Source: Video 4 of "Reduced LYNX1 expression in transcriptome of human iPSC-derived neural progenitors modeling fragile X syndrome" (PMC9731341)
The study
The authors compare neural progenitors made from iPSCs of male donors with fragile X syndrome (FXS, no FMR1 protein) and control males, using gene expression arrays, calcium imaging and time-lapse microscopy.

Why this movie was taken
It belongs to a set of clips of untreated neurospheres and neurospheres given a neutralizing antibody to tissue plasminogen activator (tPA; 200 ng/ml, added after plating), from control line HEL11.4 and FXS lines HEL70.3 and HEL100.1. The caption and frames do not say which line or treatment this file shows. Neurospheres were plated in medium without mitogens, so that cells could attach and differentiate. Label-free phase contrast, single panel, 56 frames; no fluorescent markers. In the experiment, imaging began 2.5 h after plating and covered about the first day; this clip's frame interval is not stated and no clock or scale bar is visible.

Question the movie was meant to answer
How do the neurosphere and its cells behave during early differentiation, and does this depend on FXS or on blocking tPA?

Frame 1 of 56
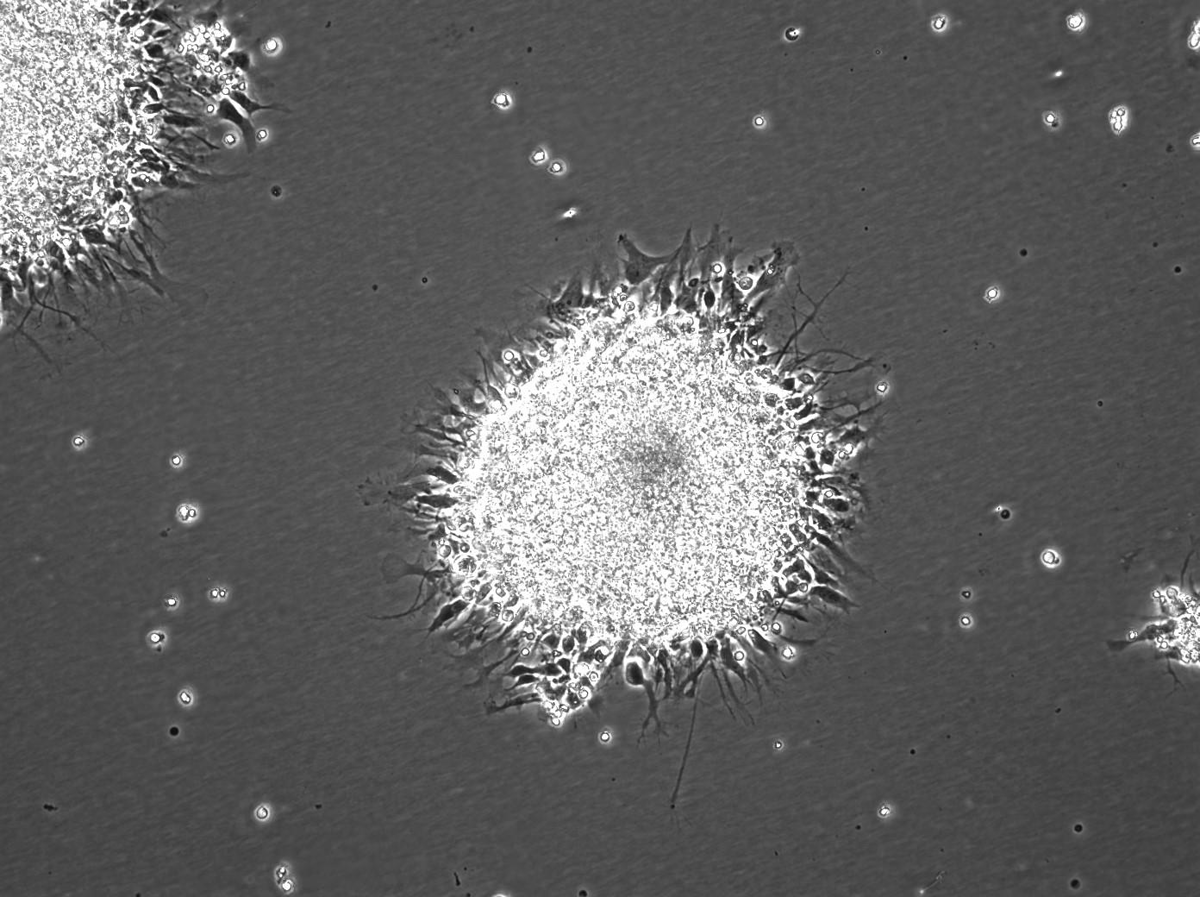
The neurosphere is a ball of neural progenitors held together by cell-cell adhesion, and it has already attached and begun to spread. Its core, too thick for phase contrast to resolve, holds most of the cells. With mitogens gone, progenitors are expected to leave the cell cycle and turn into neurons and glia. Cells at the rim grip the substrate, probably through integrins, extend processes and crawl outward, often along radial glia-like fibres.

tPA is a secreted protease that turns plasminogen into plasmin, which loosens matrix; it also signals through cell-surface receptors. In Fmr1-knockout mouse progenitors, loss of FMRP has been linked to raised tPA and altered migration, so the antibody tests whether tPA drives similar behaviour here. This clip's line and treatment are unknown, so it cannot settle that alone.

At present the sphere wears a short crown of elongated, radially aligned cells whose bodies still touch the core, so emigration has barely started. Thin processes lead the way: some branch, and one long, straight process reaches far beyond the crown, probably an early neurite. The neighbouring spheres are spreading too. Scattered round, refractile cells on the bare substrate have not spread; they are probably shed, and some may be dying.

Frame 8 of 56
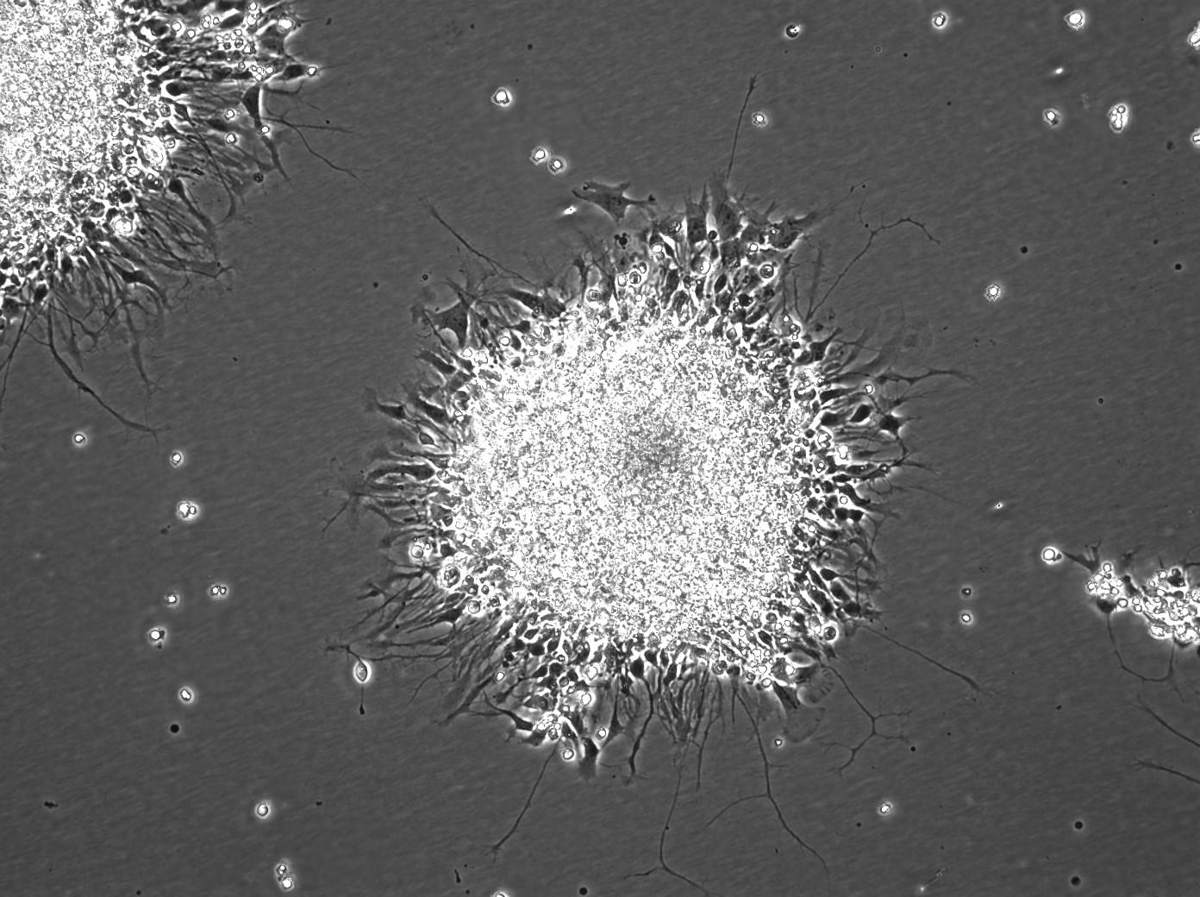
The rim progenitors are moving outward as their processes lengthen ahead of them. The crown has widened steadily all round, and cell bodies now lie several deep where one short row stood. The core has not shrunk and its margin has loosened slightly, so its many cells are probably still feeding the crown.

Process growth outpaces cell movement. Thin processes began lengthening almost at once: one was already out beyond the crown by frames 2-3, several more followed by frame 4, and some now branch near their ends. This fits growth cones pulling on the substrate while microtubules extend behind them, as in early neurites, although phase contrast cannot tell neurites from glial processes.

Two behaviours stand out among the leaders. A flat, multipolar cell has pulled away from the rim, while a compact, refractile cell with slender processes has moved outward since about frame 5, perhaps as a young neuron. The small neighbouring cluster has also extended toward this sphere. Most scattered round cells stayed put and unspread, consistent with damage or death.

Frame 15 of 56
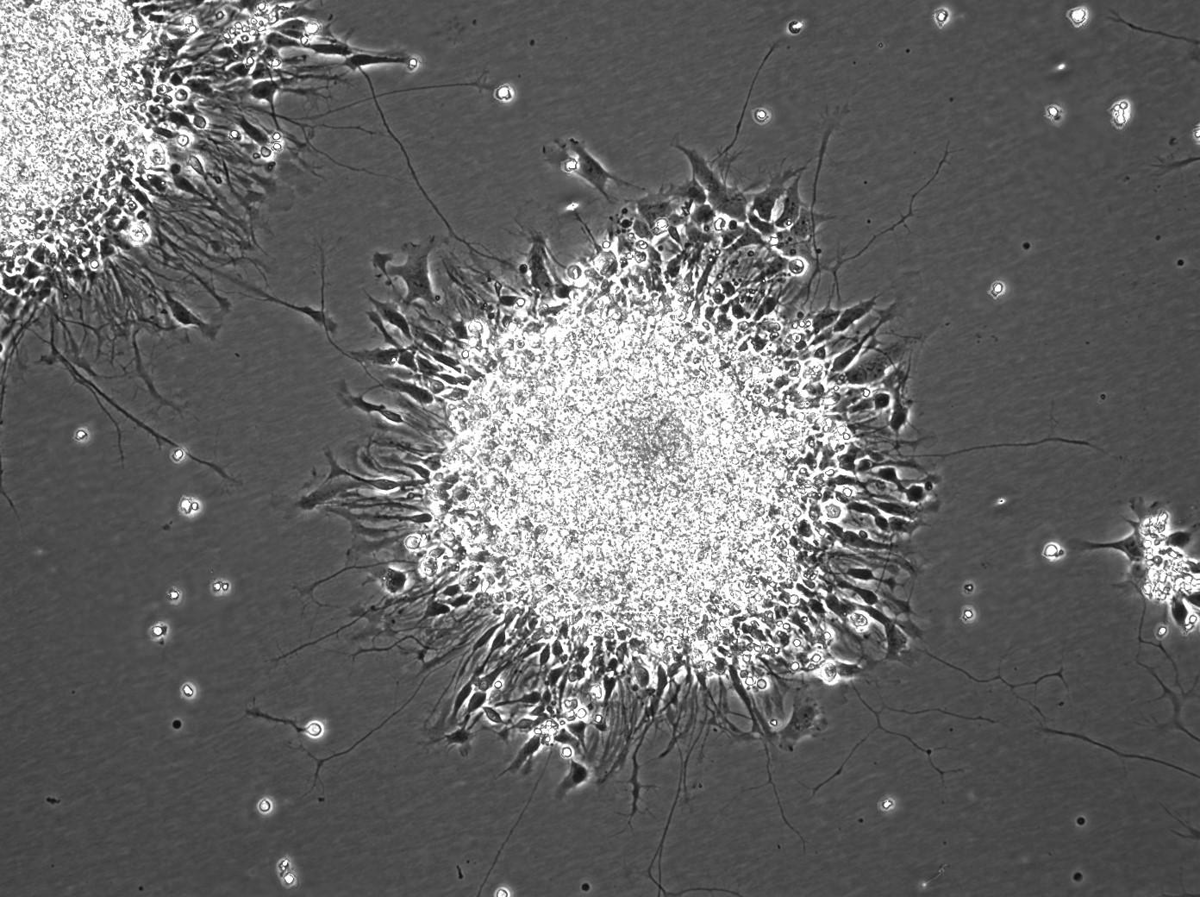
Neurites now bridge the gap to the upper sphere from both sides, so outgrowth is becoming a shared network. A neurite from this sphere's rim met one from the upper sphere tip to tip in frame 10, parted as the other pulled back, then grew on to reach the upper crown's leading cells by frames 14-15. Elsewhere in the gap, a broad growth cone from the upper sphere met a thin neurite from this one in frame 14, and in frame 15 a dark wedge sits at their junction. It is more likely a growth cone condensing on contact than a migrating soma. Contact is visible, but phase contrast cannot show adhesion or synapses.

The crown keeps widening as spindle-shaped progenitors separate into radial files, while the core is not measurably smaller. Neurites change faster: several have lengthened, branched or changed course, as expected when growth cones explore and only some branches are stabilised.

The refractile leader hovered and repeatedly changed shape, then became bipolar and stepped farther out behind a new leading process. This fits saltatory neuronal migration, in which process extension precedes soma movement. The small cluster's earlier advance has reversed: it has compacted and moved away, probably under its own contractile tension.

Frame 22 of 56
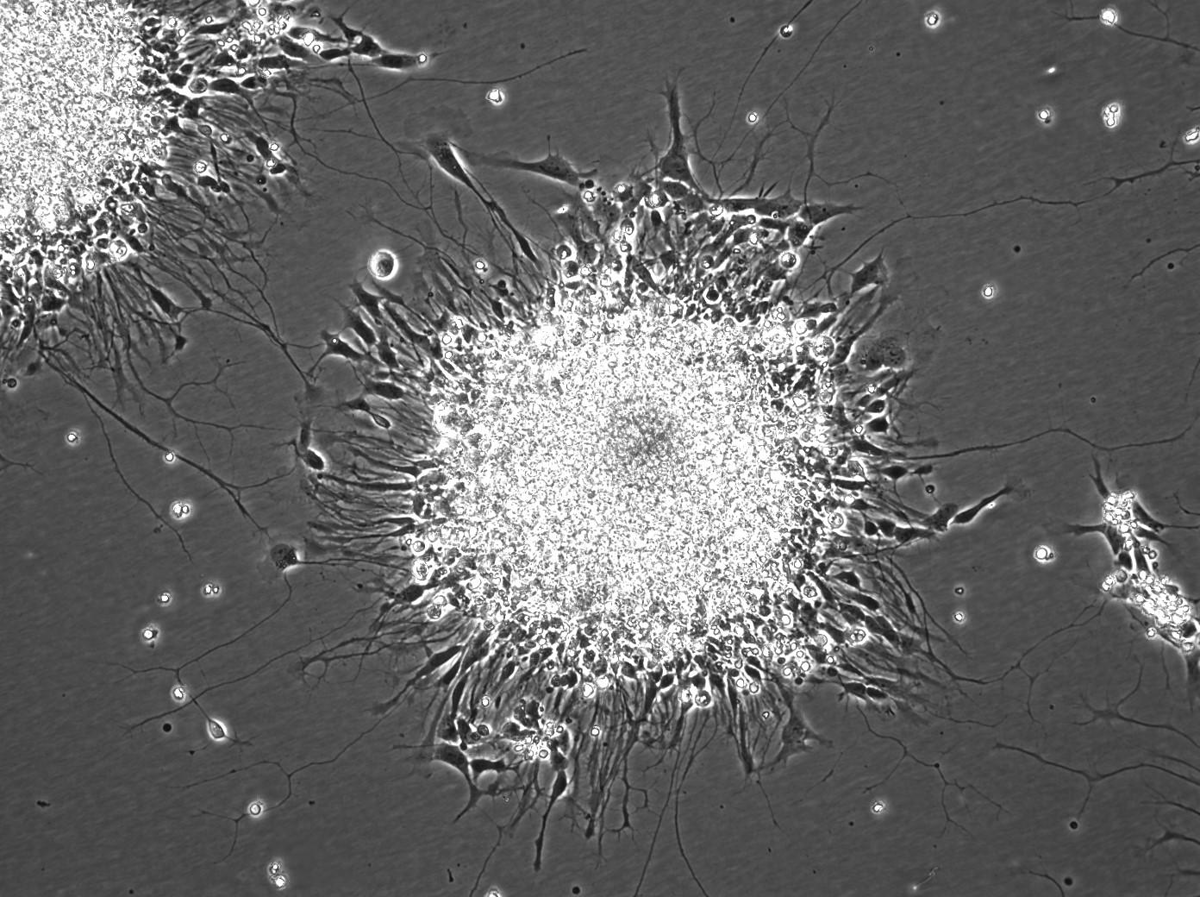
Individual progenitors are now breaking out of the crown, and the leaders move faster than the rim behind them. A spindle-shaped cell has crawled steadily toward the upper sphere, stretching a long trailing process, while others leave the opposite rim in single file, perhaps using each other as a substrate. A compact cell left later and accelerated, still tethered to the rim, and now touches a long process from the upper sphere. The lone bipolar cell has also advanced. The core shows no clear shrinkage.

Neurites continue to lengthen and branch, and more span the gap between spheres. Where the two growth fronts met, the dark wedge thinned to a plain fibre by frame 16, as expected if a growth cone merged into a continuous neurite contact.

Beside the crown, a flat, multipolar cell suddenly became round and refractile in the latest frame. This suggests mitotic rounding, so some cells may still be cycling, but detachment or death is possible until daughters appear. The small cluster has re-extended, making its earlier retreat temporary.

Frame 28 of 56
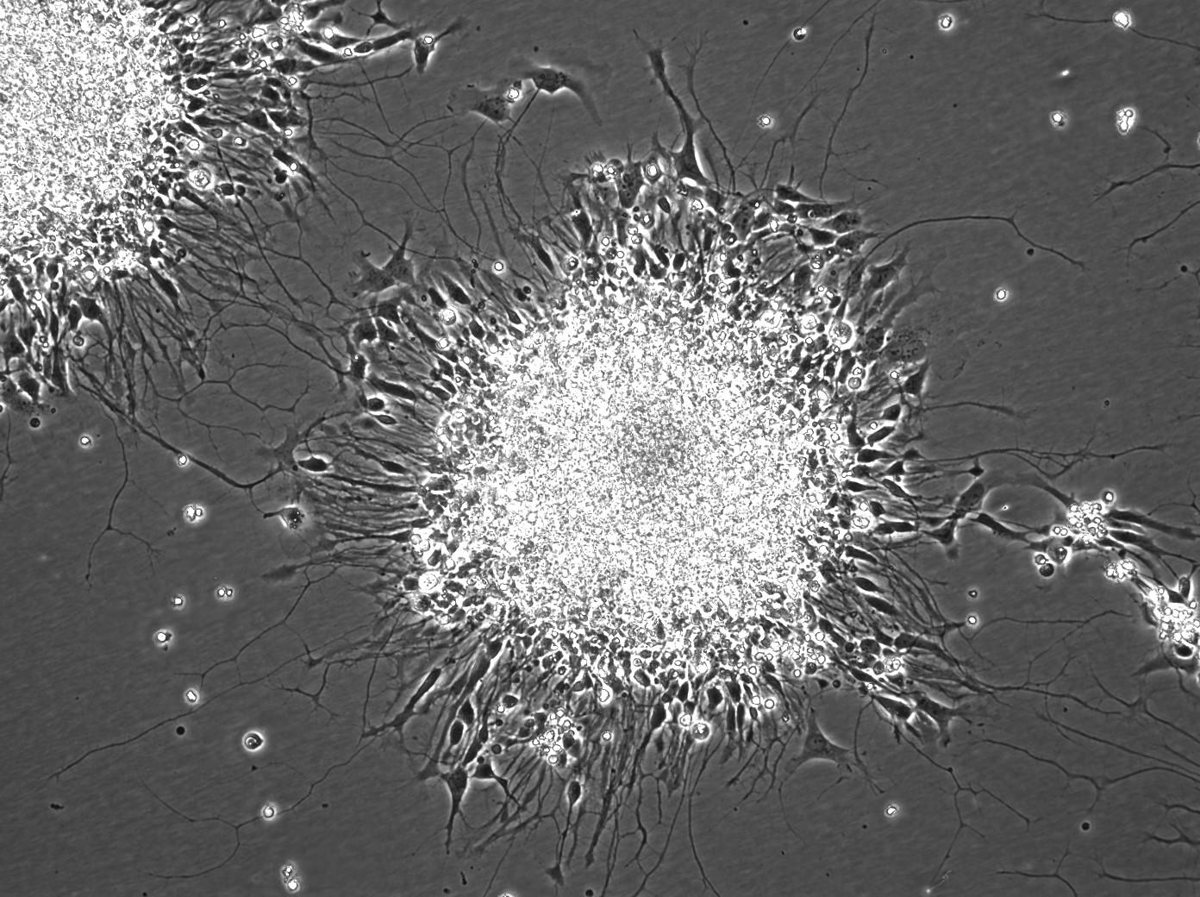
The sphere's emigrating file and the small neighbouring cluster have joined, showing that outward migration here is stop-and-go. The file's leaders first pulled back and shortened, then one re-extended a broad process. The cluster reached toward it around the same time, and by frame 26 cells touched and have stayed connected. The cluster also gathered in a loose round cell on its path. Contact with a partner probably stabilises a protrusion that would otherwise retract, perhaps through cadherin-type adhesion, and the chain may then serve as a track.

The cell that rounded beside the crown divided: it became a doublet in frame 23, and two flat sister cells have lain side by side there since frames 24-25. Some progenitors are therefore still cycling despite mitogen withdrawal, in line with human fetal neurosphere cells, which still express Ki-67 one day after plating without growth factors (PMC8915868).

Toward the upper sphere, two cells now lie clear of the crown, joined to it only by thin processes. Elsewhere, a long neurite has lost its far link and bends to a new end. The lone bipolar cell has rounded and lost its processes, which could be a pause, mitosis or early death.

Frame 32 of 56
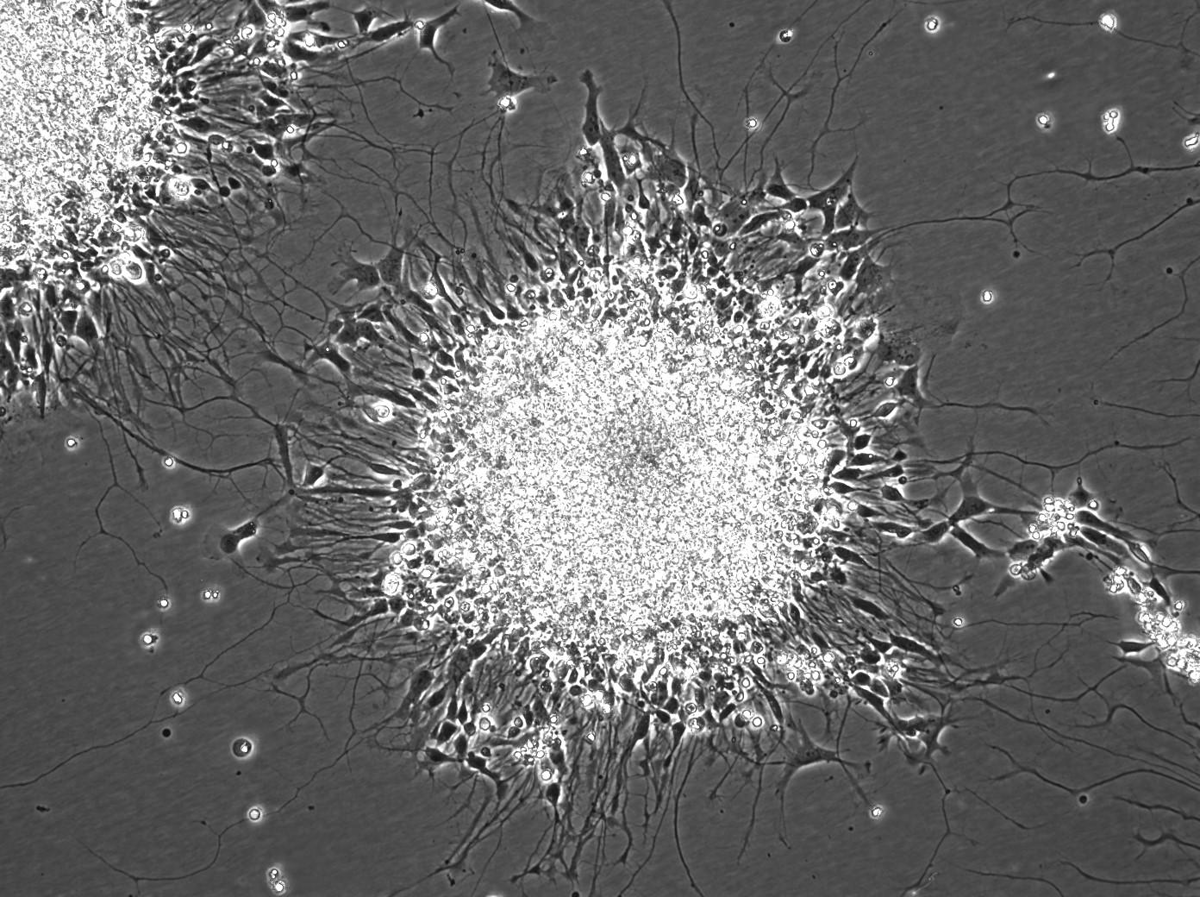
The leading progenitors keep switching between retraction and renewed advance, so little of the outward movement is steady. At the rim facing the upper sphere's outliers, a long leader held its process through frame 29, then withdrew it, and a nearby cell soon pushed out a broad spike. Such turnover suggests that adhesions must mature before a protrusion can carry a cell body outward.

Two rounded cells have taken different paths. The lone bipolar cell has stayed a smooth sphere since frame 27, dark with one bright inclusion and without processes, so it is probably dying rather than pausing. The compact cell touching the long process from the upper sphere rounded in frame 30 but re-extended and moved outward by frame 32; no daughters separate. One of the two detached cells likewise rounded in frame 29, became spindle-shaped by frame 30, and crawled away.

The sphere-cluster chain has held, and its loose cells are spreading along the junction, consistent with contact favouring attachment. Toward the far side, a long neurite has shortened and branched near its end, where a process from elsewhere now appears to meet it. The core has not measurably shrunk.

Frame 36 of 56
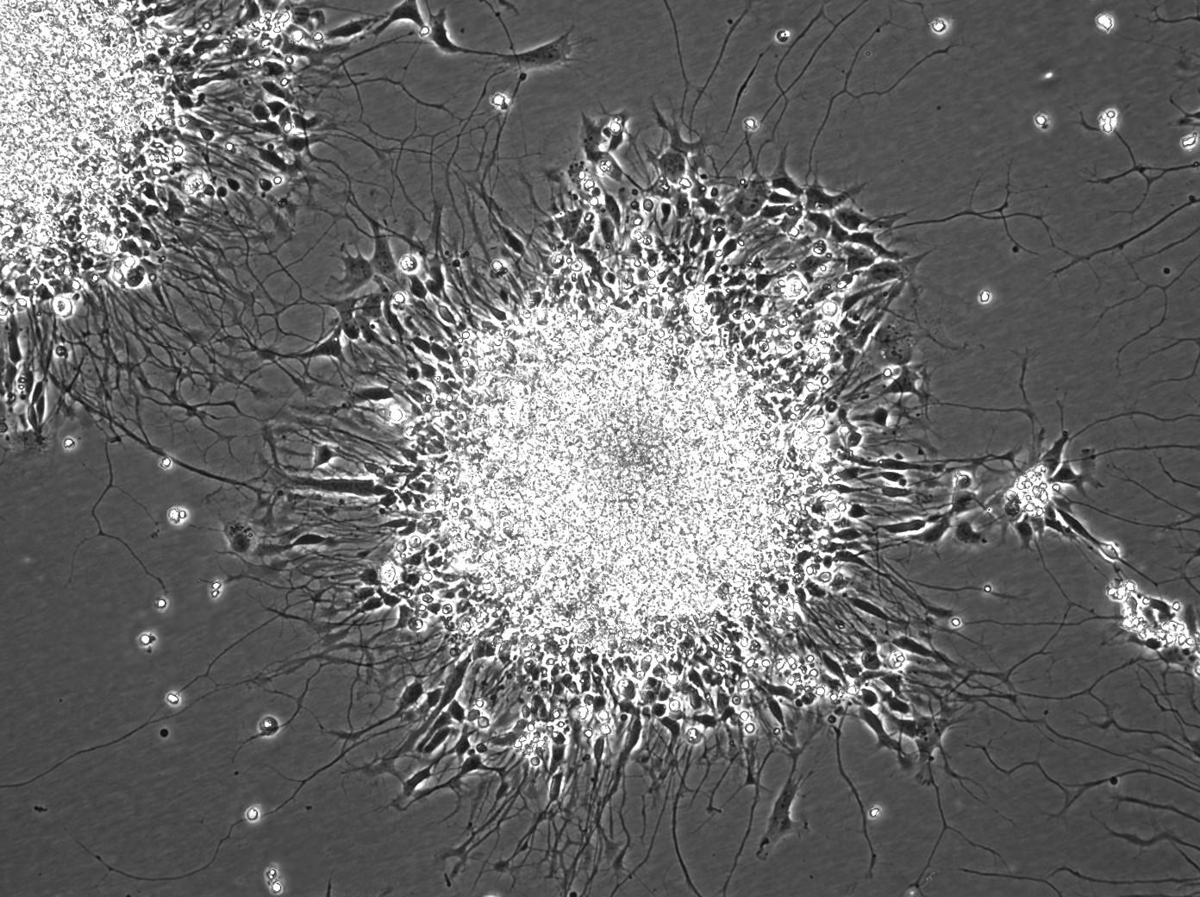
The chain between sphere and small cluster is contracting into a compact node, so the link made earlier now appears to carry tension. By frame 33 the cluster's loose cells had drawn into a tight knot ringed by short processes. It remains connected to the sphere's file and, through a taut strand holding spindle-shaped cells, to the larger aggregate beyond. Cell-cell adhesion and actomyosin pulling probably drive this, with the processes as anchors. A refractile cell seems to have left the rim and reached the bridge, although I cannot follow its identity with certainty.

Where a neurite from the upper sphere meets this sphere's rim, a radial strand has thickened about twofold by frames 34-36 and straightened, perhaps by fibres bundling or by a cell body moving into it.

Elsewhere, a flat, multipolar cell at the opposite rim narrowed into a spindle and moved outward, then slowed, as if polarising to one leading end. The tall leader shortened, and a large round cell appeared beside it in frame 34; mitosis is possible, but daughters are not clear. The compact cell near the upper sphere's long process lengthened outward through frame 35, then shortened and flattened, while the lone rounded cell stayed round. Toward the upper sphere, an elongated outlier now lies joined to that sphere's leaders. The core shows no clear shrinkage.

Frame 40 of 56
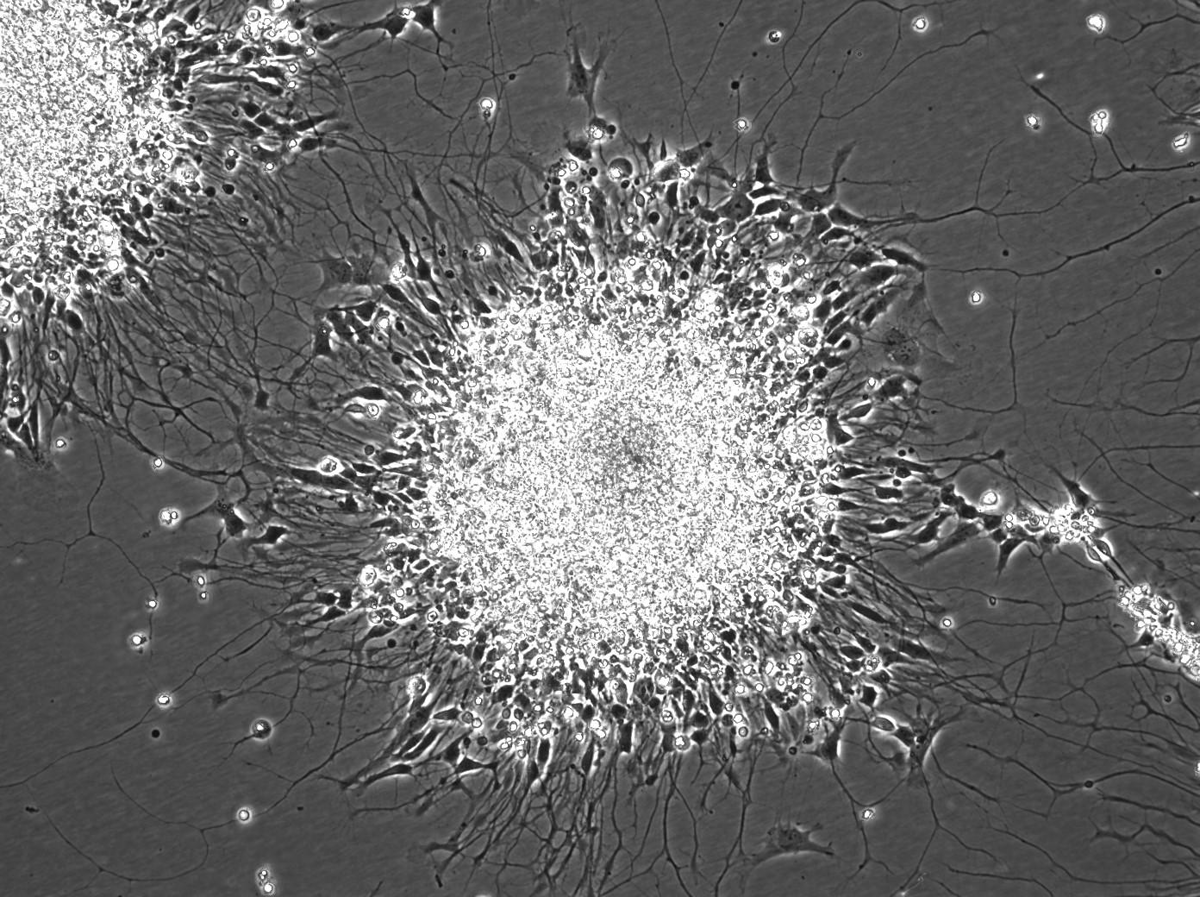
The bridge between the sphere and the small cluster has become a continuous chain of cell bodies, so the compact node was a passing phase. By frame 37 leaders from the sphere's file had closed onto the cluster, and in frames 39-40 the cluster drew out along the bridge axis toward the sphere. Mutual pulling through cell-cell contacts, with cells also crawling over one another, would explain this, although how many cells cross in either direction is unclear. A refractile round cell now sits on the chain; it could be dividing or only loosely attached.

Polarity elsewhere is reversible. The elongated outlier left the upper sphere's leaders and became multipolar by frame 37 as those leaders withdrew; it now appears linked to this sphere's rim by a process. The spindle at the opposite rim also flattened and nearly stopped. The compact cell near the upper sphere's long process sent out a long process in frames 38-39, then retracted it. Such switching probably reflects searching between bouts of directed movement. The lone rounded cell has neither spread nor crawled by itself, consistent with death. The core remains without clear shrinkage.

